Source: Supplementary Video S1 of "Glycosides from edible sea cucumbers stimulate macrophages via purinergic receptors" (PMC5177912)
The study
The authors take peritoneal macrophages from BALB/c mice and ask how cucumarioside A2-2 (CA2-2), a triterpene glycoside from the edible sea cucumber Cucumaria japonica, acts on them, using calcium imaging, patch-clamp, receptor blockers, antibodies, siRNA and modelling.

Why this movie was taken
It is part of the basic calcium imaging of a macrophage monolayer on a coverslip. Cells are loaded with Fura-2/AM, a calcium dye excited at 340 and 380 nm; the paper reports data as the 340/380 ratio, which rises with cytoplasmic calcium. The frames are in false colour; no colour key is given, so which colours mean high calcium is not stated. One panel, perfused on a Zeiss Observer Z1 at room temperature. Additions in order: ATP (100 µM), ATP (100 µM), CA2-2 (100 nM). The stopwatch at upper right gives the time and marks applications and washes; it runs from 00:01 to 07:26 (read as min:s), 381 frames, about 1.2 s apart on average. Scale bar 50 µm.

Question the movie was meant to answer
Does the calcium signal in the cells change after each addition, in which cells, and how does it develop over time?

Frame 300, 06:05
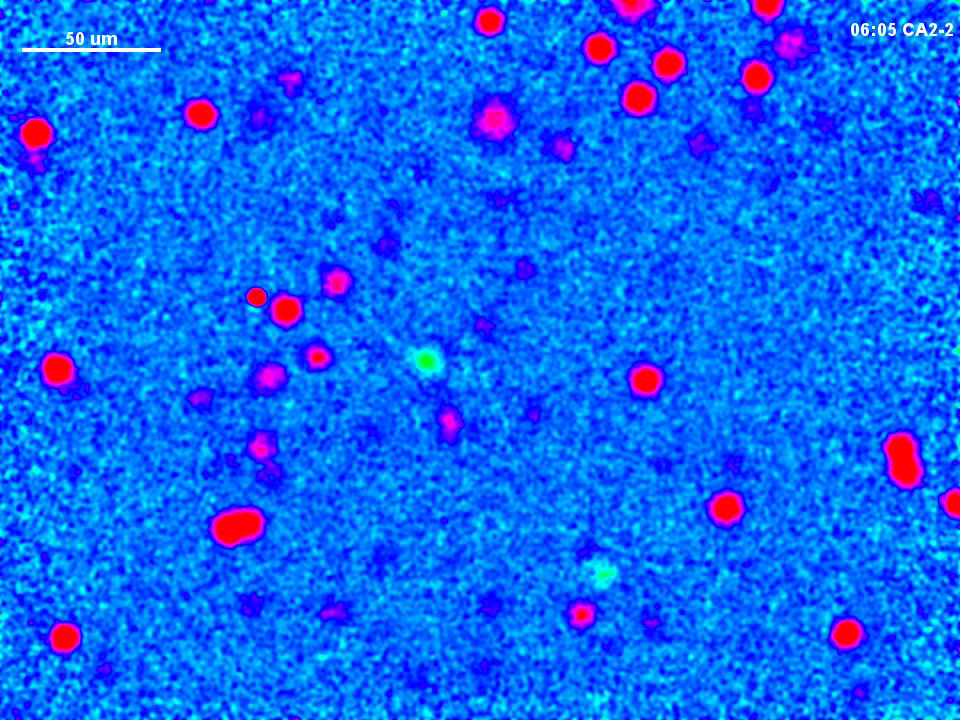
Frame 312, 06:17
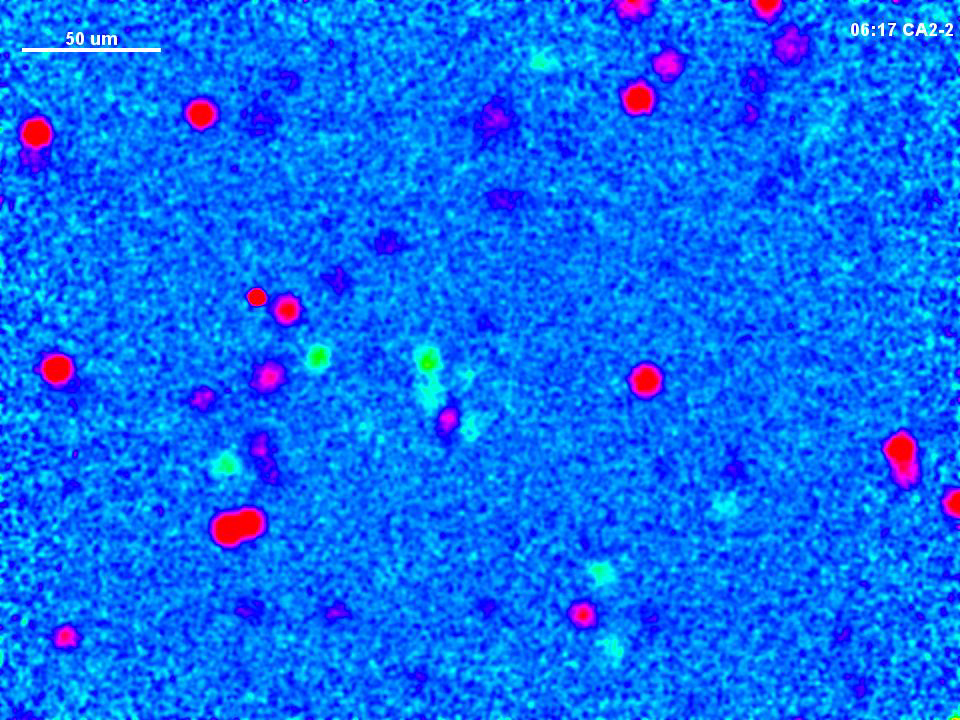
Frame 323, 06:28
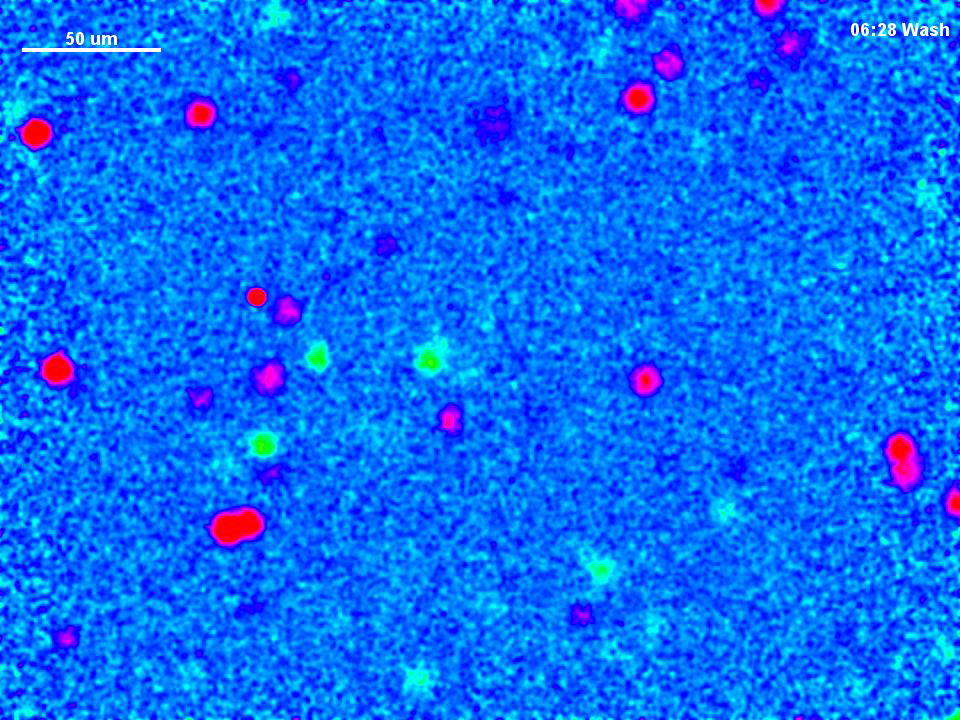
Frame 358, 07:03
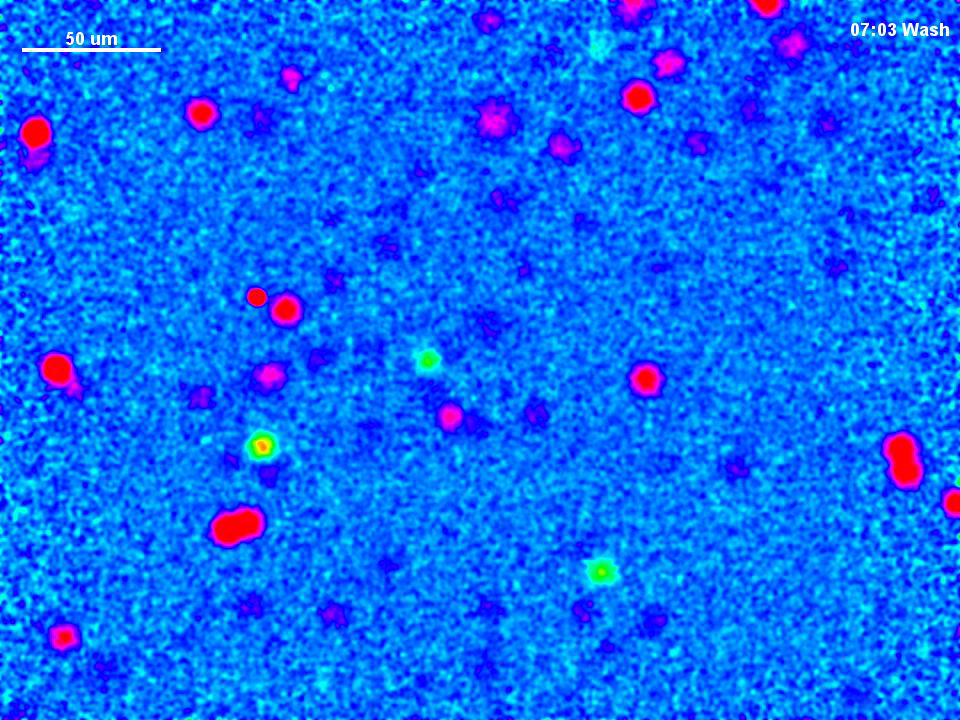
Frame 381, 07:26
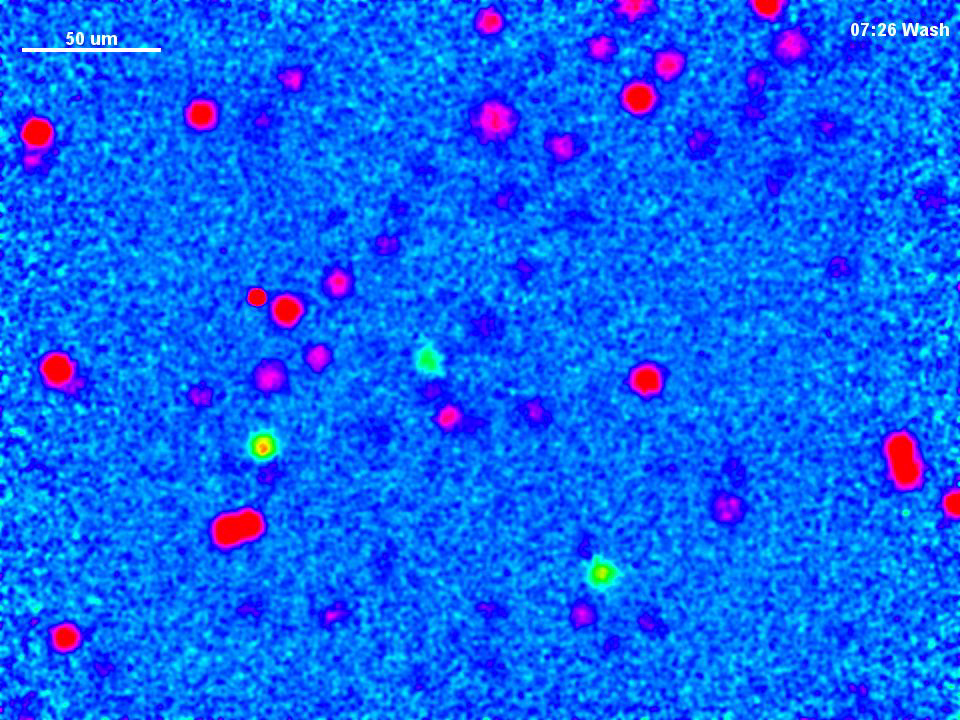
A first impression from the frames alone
One macrophage spikes and then oscillates on a raised calcium floor after CA2-2, continuing about a minute into wash. Seen: this cell goes from the low side to the high-calcium extreme at 06:20-06:21, drops to a moderate level, then peaks again near 06:36, 06:49, 07:03 and 07:20, while its touching neighbour stays low, so focus or a field-wide artefact is unlikely. It was also the late, abrupt full-scale responder to the first ATP dose and nearly failed with the second. Established: macrophage stores can release calcium regeneratively through IP3 receptors. Inference: CA2-2 may push an excitable store into repeated firing instead of only leaking calcium in; intermittent channel entry is an alternative.

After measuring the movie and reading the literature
One macrophage keeps pulsing calcium after glycoside exposure
After a 30-second pulse of a sea cucumber glycoside, 1 of 76 traced cells, a mouse macrophage, jumped to high calcium and then rose and fell about every 14 to 17 seconds for a further minute of washing, without returning to rest, while its touching neighbour did not respond and most other responding cells recovered.

The tests that would settle cause and mechanism (vehicle, replicates, calcium-free medium, store depletion, phospholipase block) do not exist for this movie. What can be settled is whether the pulsing is real, and it is, in 1 of 76 traced cells.

I converted the false colours to a relative calcium index and followed each cell. The cell at about x262,y443 sits low until the glycoside arrives. Around 26 s after the CA2-2 label appears (05:54) it shoots up within about four seconds, reaching the top of the scale at 06:20. It falls part-way, then peaks four times after the wash begins (06:24), near frames 330, 344, 358 and 375. It never drops below 207, against a resting 61, and is still high when the film ends.

This is not an imaging fault. The cell stays put, its touching neighbour is flat and uncorrelated, and the swings (SD 25) are about ten times its own earlier noise. Strict regularity is only modestly supported by four cycles (p=0.038), and the last peak is marginal in large circles.

It is rare. No other cell gave more than two peaks after CA2-2, and none cycled in a control wash or after ATP. The detector finds a planted copy of this oscillation in 60 of 60 traces at full size but 13 of 60 at 0.3 size, so small oscillations could be missed. Persistence alone is less special: 6 of 53 responders kept over half their rise at the end, while 41 had fallen below a fifth. Drug-free slow bumps occur in 7 of 76 cells, this one included, so coincidence is unlikely, not impossible. The cell answered the first ATP dose fully, barely late, and the second at 16%.

Why it pulses is untested. A review reports that low ATP or UTP makes macrophages oscillate, and the paper finds CA2-2 needs ambient ATP, since apyrase removes its effect. That fits P2Y-driven store cycling or P2X entry; the paper's blocker and siRNA data favour P2X4 entry. Membrane permeability is also open, because 15 of 55 responders were blind to ATP. An injured cell is not excluded.

The paper uses the word "oscillations" for CA2-2 but plots single reversible transients and brief currents, with no period or persistence found. The film therefore shows one example of a behaviour the text names and the figures omit: a known macrophage behaviour with a new possible trigger.

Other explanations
1) Intermittent entry through channels or transient glycoside-induced permeability, without store cycling (~30-35%). For: CA2-2 inward current (Fig 3a); 15 of 55 CA2-2 responders had an ATP1 response under 25, and several hold smooth plateaus. Against: the current shown is brief, not a 15 s rhythm.
2) Spontaneous oscillation coinciding with the drug (~15%). For: 7 of 76 cells, cell A included, show slow bumps without a drug; some may be a shared drift near the clock gap. Against: these are single or slow (tens of seconds) bumps, A's own is small, A was flat in the minute before CA2-2 (SD 2.4) and steps up during it.
3) Injured cell with an unstable raised signal (~5-10%); the movie ends before recovery or death, so not excluded. Pure noise <3%: peaks far exceed noise at the same times for all radii.
4) Focus, drift or colour wrap (<3%): fixed centroid, uncorrelated neighbour, unclipped hue.
5) ATP carry-over (<3%): ATP2 response had declined for over three minutes.

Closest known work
PMC5177912 (source, opened): claims CA2-2 calcium oscillations in words; plotted traces are single transients. Nearest other paper opened: PMC4245916 (review), citing Hanley et al. 2004: low ATP or UTP (10 µM) induces calcium oscillations in macrophages and IL-6 transcription; same cell class and behaviour, different agonist. What is left as new is only the trigger and the visible ~15 s repeat on a raised floor outlasting the pulse, in one cell. PMC439002 (Hanley 2004 itself): tried, not in the open collection, so period and pharmacology not compared. PMC12354650 (opened): spontaneous and fMLP-related calcium oscillation in neutrophil-like cells needs PLCgamma2. PMC10668486 (opened): no calcium passage found. PMC5666425 (opened): no calcium oscillation passage found. PMC5083710: search entry only.

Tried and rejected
Drift, focus and colour wrap rejected. Duplicated frames not found. Searched all 76 traced cells for similar oscillators: none, with the detector validated by injection; some cells have double bumps at low prominence, (488,666) and (16,110) among them. "Late responder to ATP1" rejected as more than marginal. Persistence alone is not unique: 6 of 53 responders still held over half their peak at the end and 41 of 53 were under 20%. Noticed separately: 15 of 55 CA2-2 responders lacked an ATP1 response; cell (600,572) rises slowly to one late hump. Ten literature searches found no glycoside-evoked macrophage oscillation trace, but they cover only titles and abstracts of open papers.

